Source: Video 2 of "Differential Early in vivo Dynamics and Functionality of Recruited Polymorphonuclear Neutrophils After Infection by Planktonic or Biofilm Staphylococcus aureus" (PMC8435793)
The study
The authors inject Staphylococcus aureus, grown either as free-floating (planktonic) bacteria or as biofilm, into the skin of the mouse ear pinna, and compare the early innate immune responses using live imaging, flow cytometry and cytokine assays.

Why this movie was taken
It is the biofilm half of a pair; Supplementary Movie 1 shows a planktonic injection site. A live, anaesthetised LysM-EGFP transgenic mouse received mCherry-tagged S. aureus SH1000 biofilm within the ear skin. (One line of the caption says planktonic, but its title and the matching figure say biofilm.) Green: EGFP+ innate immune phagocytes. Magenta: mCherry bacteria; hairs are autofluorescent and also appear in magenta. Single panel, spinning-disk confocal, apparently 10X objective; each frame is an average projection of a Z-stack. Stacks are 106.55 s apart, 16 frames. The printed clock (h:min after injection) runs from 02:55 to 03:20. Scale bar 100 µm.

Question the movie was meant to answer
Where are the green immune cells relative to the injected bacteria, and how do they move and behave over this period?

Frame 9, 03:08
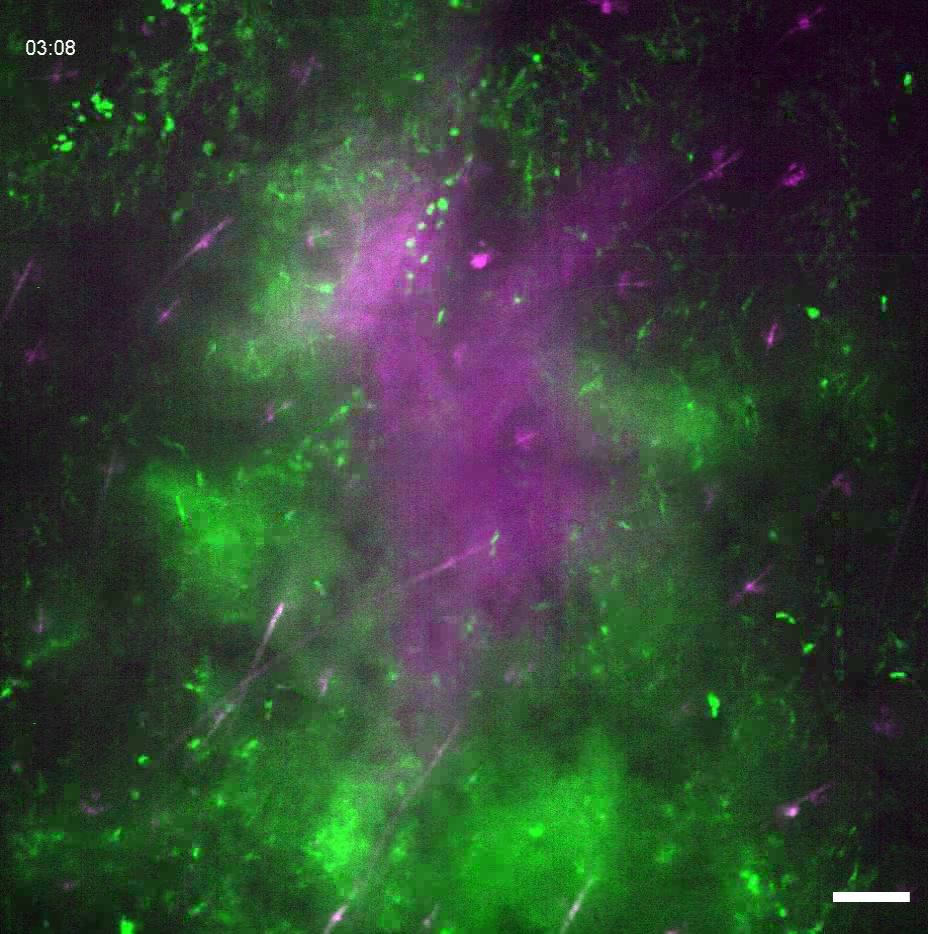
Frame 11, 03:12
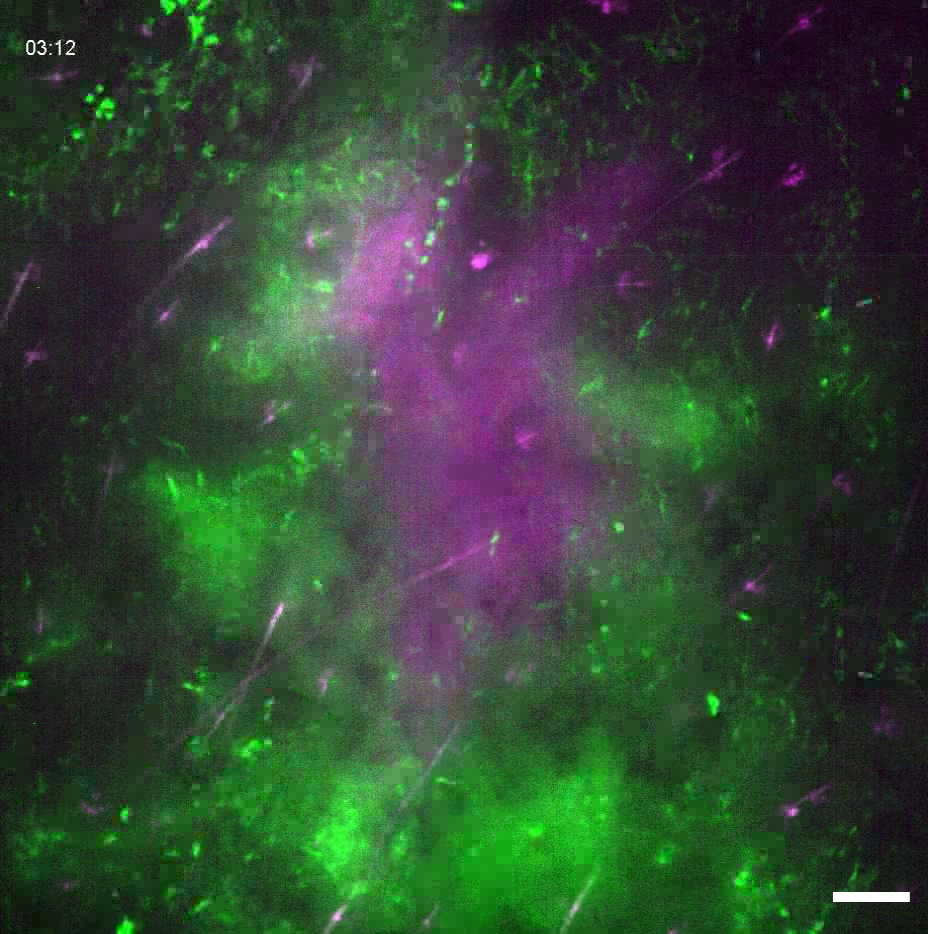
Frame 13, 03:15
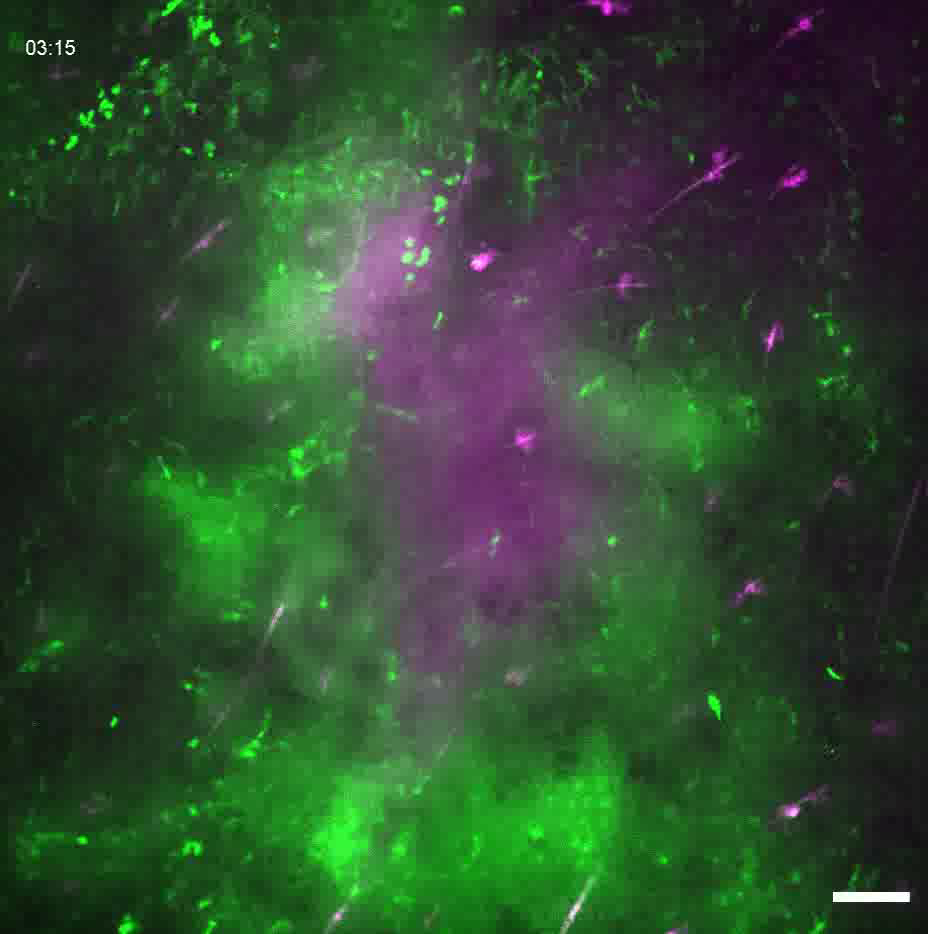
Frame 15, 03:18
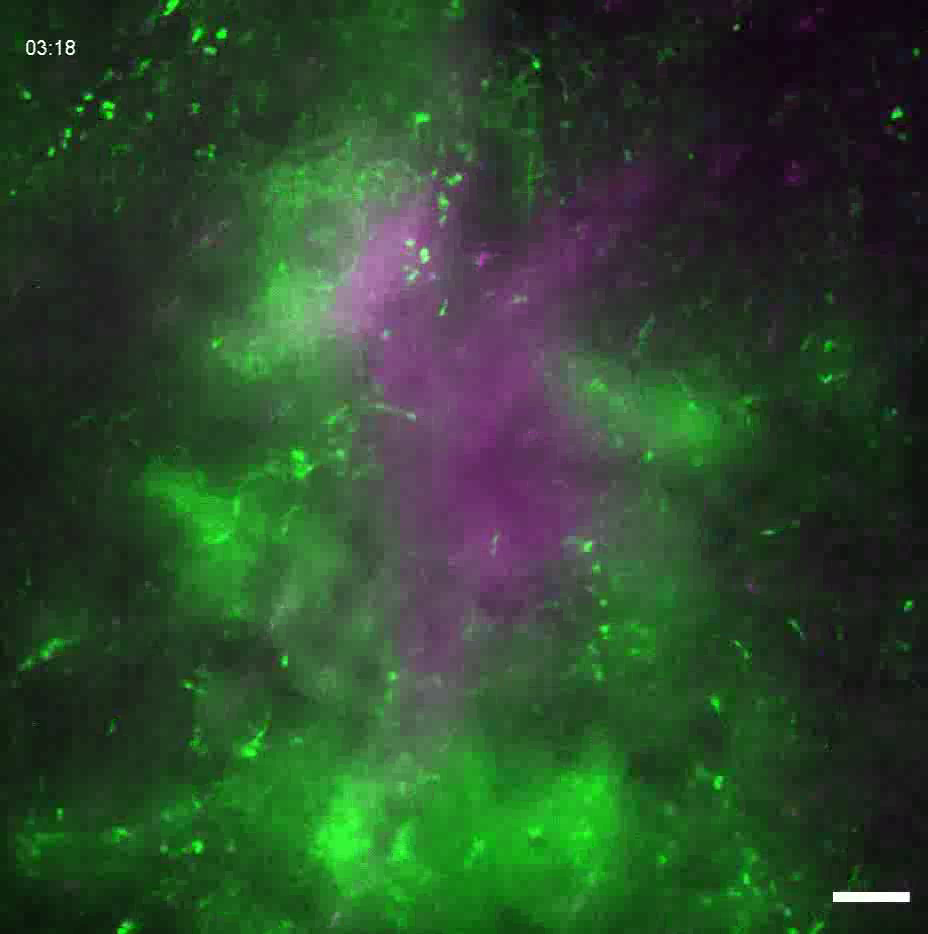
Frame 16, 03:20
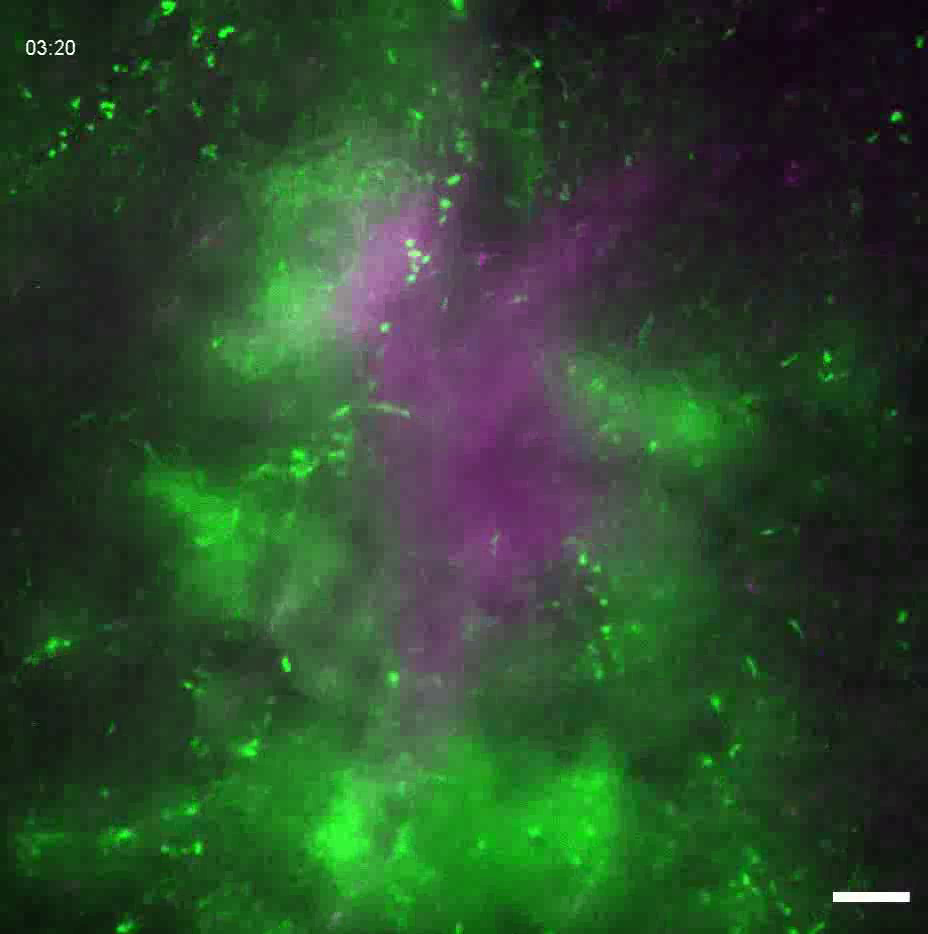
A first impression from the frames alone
An EGFP strand grows over the biofilm with its outer end fixed, then stops. From frame 9 to 13 a thin EGFP strand lengthens to roughly 50-60 µm over the mCherry deposit. Its outer end stays near the margin while its inner tip advances at about crawling speed, and the tip then holds from frame 13 to 16 as the strand brightens. A single crawling cell would normally bring its rear along, so an anchored base with an advancing tip is unusual. The strand begins where a tight file of cells had ended. It could be a train of neutrophils filling a vessel or cleft, one extremely stretched cell, a membrane trail, or extruded EGFP-bearing material. These are guesses, but the strand is the clearest structure entering the footprint away from the upper file.

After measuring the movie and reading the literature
Green strand at biofilm edge: anchoring not shown
One green line really does lengthen over the bacterial deposit, but video compression creates much of the evidence that its rear end is fixed, and it is more likely a few immune cells in a row than one anchored, growing structure, although that is not settled.

Two tests that would settle this cannot be run: there are no raw stacks, and no nuclear, DNA or vessel label. A third, the strand's summed signal, is only weakly in favour of my reading. All of it rests on one strand in one biofilm movie.

The movie shows phagocytes around an injected S. aureus biofilm. From 03:08 a green strand appears on the left flank, where a file of cells had been pushing toward the deposit. The strand is real: nothing comparable lies on its path in frames 1-8, and it survives a complete image refresh at frame 13. It reaches 50-57 µm, and its tip advances at about 8 µm/min, within the cell speeds the authors plot.

The fixed outer end is not established. In frames 11 and 12 the block holding the base is a copy of frame 10. When the image is refreshed at frame 13, base contrast falls from 41 to 10 and the end moves inward by about 13 µm. The base is then written again in frames 14-16, so a persistent base cannot be ruled out either. The tip does not simply hold: it stops and falls back about 13 µm.

The simplest reading, which is inference, is two or more phagocytes following one path. The strand has a cell's width and two or more peaks in 5 of 8 frames, although three peaks appear in only one. Its signal rises from 0.9 to 5.1 times that of a median object while the median itself stays level. Against this, objects differ widely in brightness. One nearby rod-shaped object alone carries as much signal as the strand does at frames 13-15, and only frame 16 clearly exceeds it. That same rod loses 84% of its signal over frames 13-16, so late signals are unreliable. I therefore put the train at about 55% and a single stretched cell at about 25%.

Such stretching is known: tethered neutrophils at inflamed vessels elongate, to more than 50 µm in a mutant. A moving cell can also be drawn as a 48 µm bar for one frame here, but the strand lasts eight.

A search for new thin objects over 45 µm found the strand in frames 12-14 and none in the planktonic movie. With one movie per condition this says nothing about biofilm. The paper says only that few cells penetrate; the passages and figures opened do not describe the strand. Cause and mechanism are untested.

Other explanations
1. One stretched phagocyte with a retained rear: about 25%. For: signal within the single-object range in frames 9-15; base signal returns in 14-16; continuous in frame 14; >50 µm uropods published. Against: frame 16 signal exceeds 98% of objects; two or more peaks in 5 of 8 frames; part of the anchoring is copied pixels.
2. Pre-existing fibre, vessel or hair tilting into the imaged depth: about 8%. For: hair contrast falls in frames 14-16. Against: growth in frames 9-12 with hairs and drift stable, starting at the file front; nothing on the path before.
3. Extruded material, membrane trail or NET: about 7%. For: biofilms provoke NETs in penetrating PMNs in vitro (Bhattacharya 2020, as cited by the source). Against: cell-like width and speed; no DNA label, so untested.
4. Codec or within-stack motion streak: about 5%. For: the same movie draws a moving cell as a 48 µm bar for one frame, and makes one block bar. Against: the strand lasts 8 frames, through a full refresh.

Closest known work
NEAREST, PMC8435793 (source; opened by passages): same movie; says only that few cells penetrate. Left as new: one strand, described by nobody, of unproven nature.
PMC13694715 (opened by passages): perivascular neutrophils in Gpr84-/- mice with extended uropods, >50 µm in some cells. Same size and tethered shape; differs in mutant, labelled venule, no bacteria. Cites Hyun 2012 (not found to open).
PMC10431918 (opened by passages): after IL-1beta, Lyz2-GFP cells show delayed uropod detachment and significant elongation. Same reporter; no biofilm.
PMC6990489 (opened by passages): same ear model, LYO-S2 strain; Movie S3 titled 'Most immune cells arrest at the periphery of injected biofilms'. No strand in passages read.
PMC13556241 (opened by passages): S. aureus biofilm intravital imaging; limited neutrophil penetration. No strand in passages read.
PMC7220926 (abstract only): neutrophils arriving in close succession take alternate capillary branches.

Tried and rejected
Pure codec ghost: survives the frame-13 refresh. Lateral drift: too small. Earlier presence: path near background in frames 1-8 apart from a faint spot near x 368. EGFP/mCherry double signal from the grey colour: red is raised too, but block-wise chroma errors make colour uninformative. First long-object search: too permissive, printout cut off; replaced by a check. My first-draft claim that signal growth rules against one cell: withdrawn, because single objects reach the same signal up to frame 15.

